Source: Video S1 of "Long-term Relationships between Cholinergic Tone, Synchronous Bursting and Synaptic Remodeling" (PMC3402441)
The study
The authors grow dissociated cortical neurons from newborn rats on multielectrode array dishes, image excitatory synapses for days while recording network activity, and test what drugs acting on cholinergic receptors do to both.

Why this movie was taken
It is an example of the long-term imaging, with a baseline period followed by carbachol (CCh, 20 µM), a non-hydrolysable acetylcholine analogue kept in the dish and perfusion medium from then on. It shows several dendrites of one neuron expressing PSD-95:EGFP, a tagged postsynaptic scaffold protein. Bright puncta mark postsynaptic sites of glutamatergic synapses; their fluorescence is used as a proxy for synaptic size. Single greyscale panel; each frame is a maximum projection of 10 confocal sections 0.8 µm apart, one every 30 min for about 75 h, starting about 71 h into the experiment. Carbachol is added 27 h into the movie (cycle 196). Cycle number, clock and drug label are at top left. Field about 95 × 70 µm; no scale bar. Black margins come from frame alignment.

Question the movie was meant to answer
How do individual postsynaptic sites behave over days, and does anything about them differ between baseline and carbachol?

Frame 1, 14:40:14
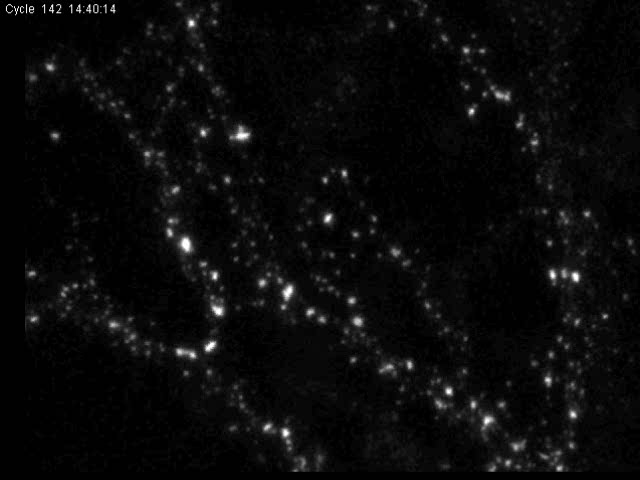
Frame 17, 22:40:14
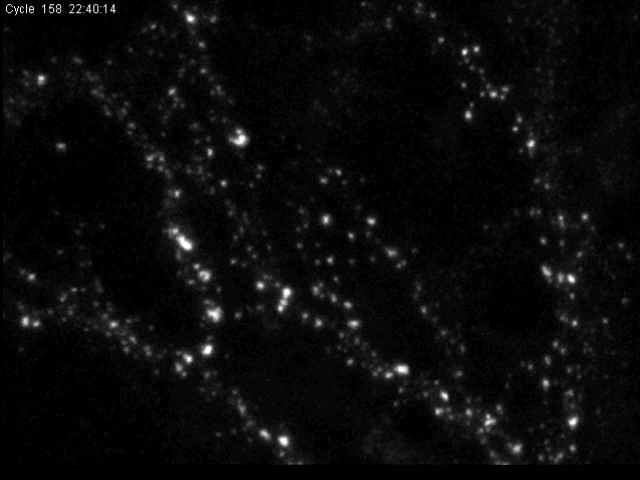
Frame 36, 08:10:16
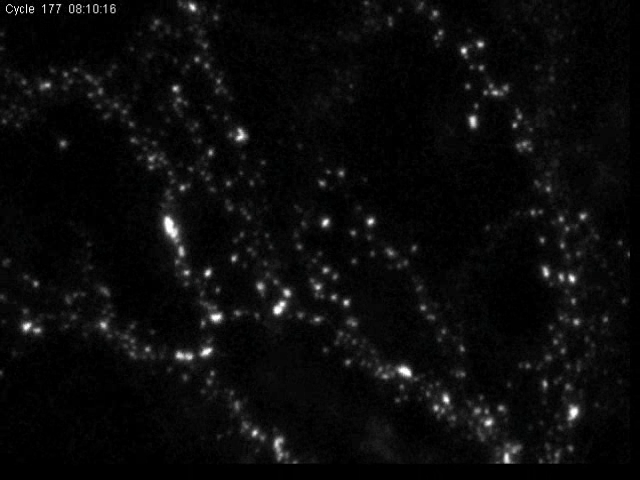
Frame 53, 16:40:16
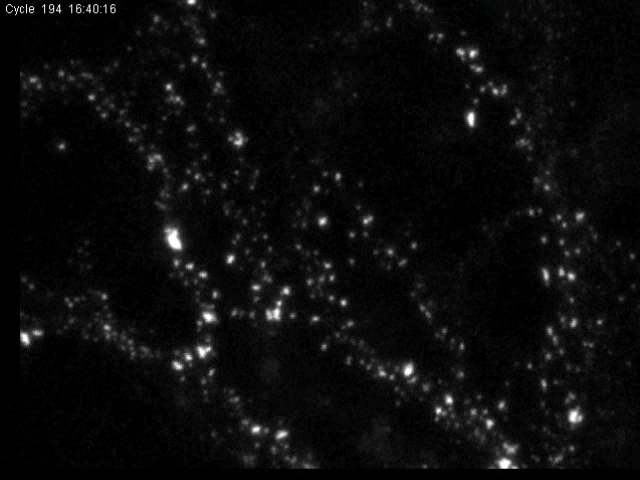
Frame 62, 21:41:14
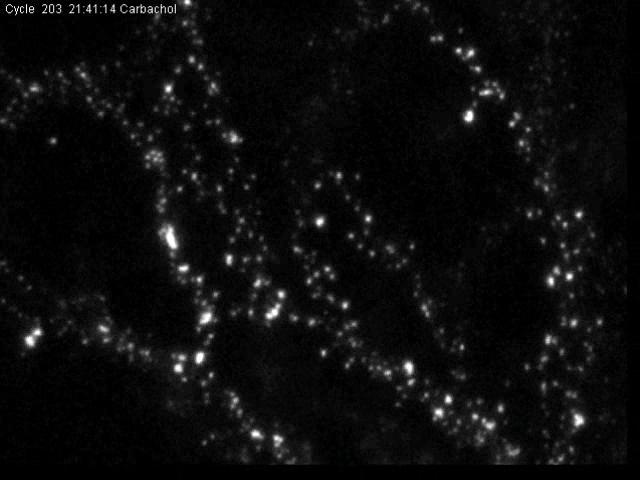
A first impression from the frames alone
Synapse inequality seems to grow at baseline, then relax under carbachol. The movie may show a change in the shape of the size distribution as well as its mean. Across baseline a few sites become dominant: the left-dendrite rod, the lone upper-right site and the lower central site. Much of the lower-left dendrite looks faint by frames 47-55. After carbachol faint sites fill in, and the left-dendrite giant and the central chain lose dominance, so late frames look more even. Baseline dominance could reflect drift or reinforcement under bursting input, and carbachol could weaken that bias. Regression to the mean, display saturation, and merging or separation of puncta could mimic it. Notes 13-day-scale averages and the roughly proportional gain in followed sites do not settle it, because the brightest sites are clipped.

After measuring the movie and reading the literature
After carbachol, brightest synapses lose relative dominance
In one neuron, synapse brightness did not become more unequal before the drug, and after carbachol the brightest tenth or so did not keep pace with the rest, while the bulk of synapses stayed as unequal as before and part of the visible evening-out is display clipping.

This concerns one field of one neuron, with no untreated control movie and no raw stacks, so cause cannot be tested here.

The first reader proposed that synapses grow more unequal under baseline bursting and that carbachol relaxes this. The first half fails. Across all detected puncta the coefficient of variation (CV) was 0.848 at the start and 0.840 just before the drug. Two of five regions did become more unequal, and the three named sites brightened, but three regions were flat or fell and another bright site faded. The dominance of a few sites is real locally, but offset elsewhere.

The second half holds in a narrower form. After carbachol the CV fell to 0.604 and skew from 2.36 to 1.08. Because bright pixels clip, I multiplied baseline frames to the late mean and clipped them again. That uniform-growth null explains about 39% of the fall. The field and four of five regions were below every null frame in nine of nine late frames; the left-dendrite region, which holds the giant rod, was not.

The remaining narrowing belongs to the brightest sites. Dropping the top 40 puncta per frame, about 12%, removes it: CV is 0.473 before, 0.486 after, 0.492 in the null. The tracked cohort agrees: 56 of 67 unsaturated synapses gained fluorescence, yet CV was 0.434 before and 0.439 after. Gains varied widely and showed no clear dependence on initial size. Pure addition, which I first favoured, predicts 0.306 and is rejected. Slopes of later on earlier size, corrected for growth, do not clearly change with the drug.

The source paper already reports most of this for this same experiment: superimposed baseline distributions, growth nearly independent of size, and the greatest fractional growth in the smallest synapses. Fig 2C, digitised by eye, shows a shorter relative tail but an unchanged Gini index and a wider relative middle, so it does not support a general evening-out. Fig 3 shows bursting partly recovering while inequality stays low, which speaks against a simple link to bursting. A 2014 paper from the group reports that z-scored distributions superimpose after carbachol; our bulk is consistent with that, our tail is not.

I put about 60% on steady baseline, bulk growth that preserves relative spread, and a lagging top tail exaggerated by clipping. Chance turnover of a few giants remains a serious rival. The only new element, loss of skew, needs raw stacks, several neurons and vehicle dishes.

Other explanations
1. First reader: bursting reinforces winners, carbachol removes the bias. Against: no net baseline widening; cohort change falls with size at baseline (rho -0.54); the paper's baseline curves superimpose; in this same experiment the burstiness index partly recovers (about 0.4 to nearly 0.8, Fig 3E) while inequality stays low. For: local rises in 2 of 5 regions. About 5%.
2. Display clipping alone. For: accounts for about 39% of the whole-field CV fall and all of it in the left-dendrite region. Against: 9 of 9 late frames below every null frame in the other 4 of 5 regions; the paper's Fig 2C, digitised by eye, also shows a shorter relative tail. About 10%.
3. Chance turnover or regression to the mean of a few giants, independent of drug. For: narrowing sits in the top 12%; giants were picked because they grew; one bright site was already fading at baseline. Against: new giants do not replace them after the drug, and baseline CV was steady for 27 h. One field cannot exclude it. About 15%.
4. Detection, merging or splitting. For: puncta count rises 319 to 335-353, and fused bright objects may resolve. Against: similar result at three thresholds. About 10%.
5. Increased pull to an average under carbachol. Not supported: 18-frame slopes divided by fold change overlap before (0.57-0.74) and after (0.63-0.90). Below 5%.
Repeated or spliced frames: none seen. Focus was not separately measured.

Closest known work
PMC3402441 (source, opened): same recording; stable baseline and non-multiplicative growth with greatest fractional gain in the smallest. Differs: does not state that the relative upper tail shortens.
PMC4183425 (Statman 2014, passages opened; its figures not seen): nearest independent test. One neuron's distribution 24 h after carbachol reportedly superimposes on the pre-drug one when z-scored, with gain unrelated to initial size and rank order not kept. Same: my bulk and cohort behave this way. Differs: whole-field skew falls here, so the shape is not fully kept. That loss of skew is all that is left as new.
PMC2693930 (Minerbi 2009, passages opened): active networks constrain sizes, TTX broadens them. Same baseline constraint, different drug.
PMC5546711 and PMC10394416: abstracts only; skewed size distributions, no carbachol.

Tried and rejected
My first draft favoured additive growth and said the carbachol slope was steeper. Rejected: pure addition predicts cohort CV 0.306 against 0.439 observed, and although 45-frame slopes rise (0.34, CI 0.17-0.59, to 0.82, CI 0.56-1.07), 18-frame slopes corrected for growth overlap; early baseline tracking slips may lower the first value.
The cohort's baseline narrowing may itself be partly tracking error or selection.
Two box trackers failed (49 duplicates; a check, timeout). The third kept 74 of 116 initial detections (the authors drew 101 boxes), 67 usable. A check crashed and was completed as a check.
Raising clipped pixels 1.5-3 fold keeps late CV below baseline. Adding a constant to baseline signal also lowers CV (0.812 to 0.730 at +9), so an offset could mimic narrowing in part.
The gain search in a check used three frames; a check repeats it on all nine. Compression and unknown black level make absolute CVs not comparable with the paper's.

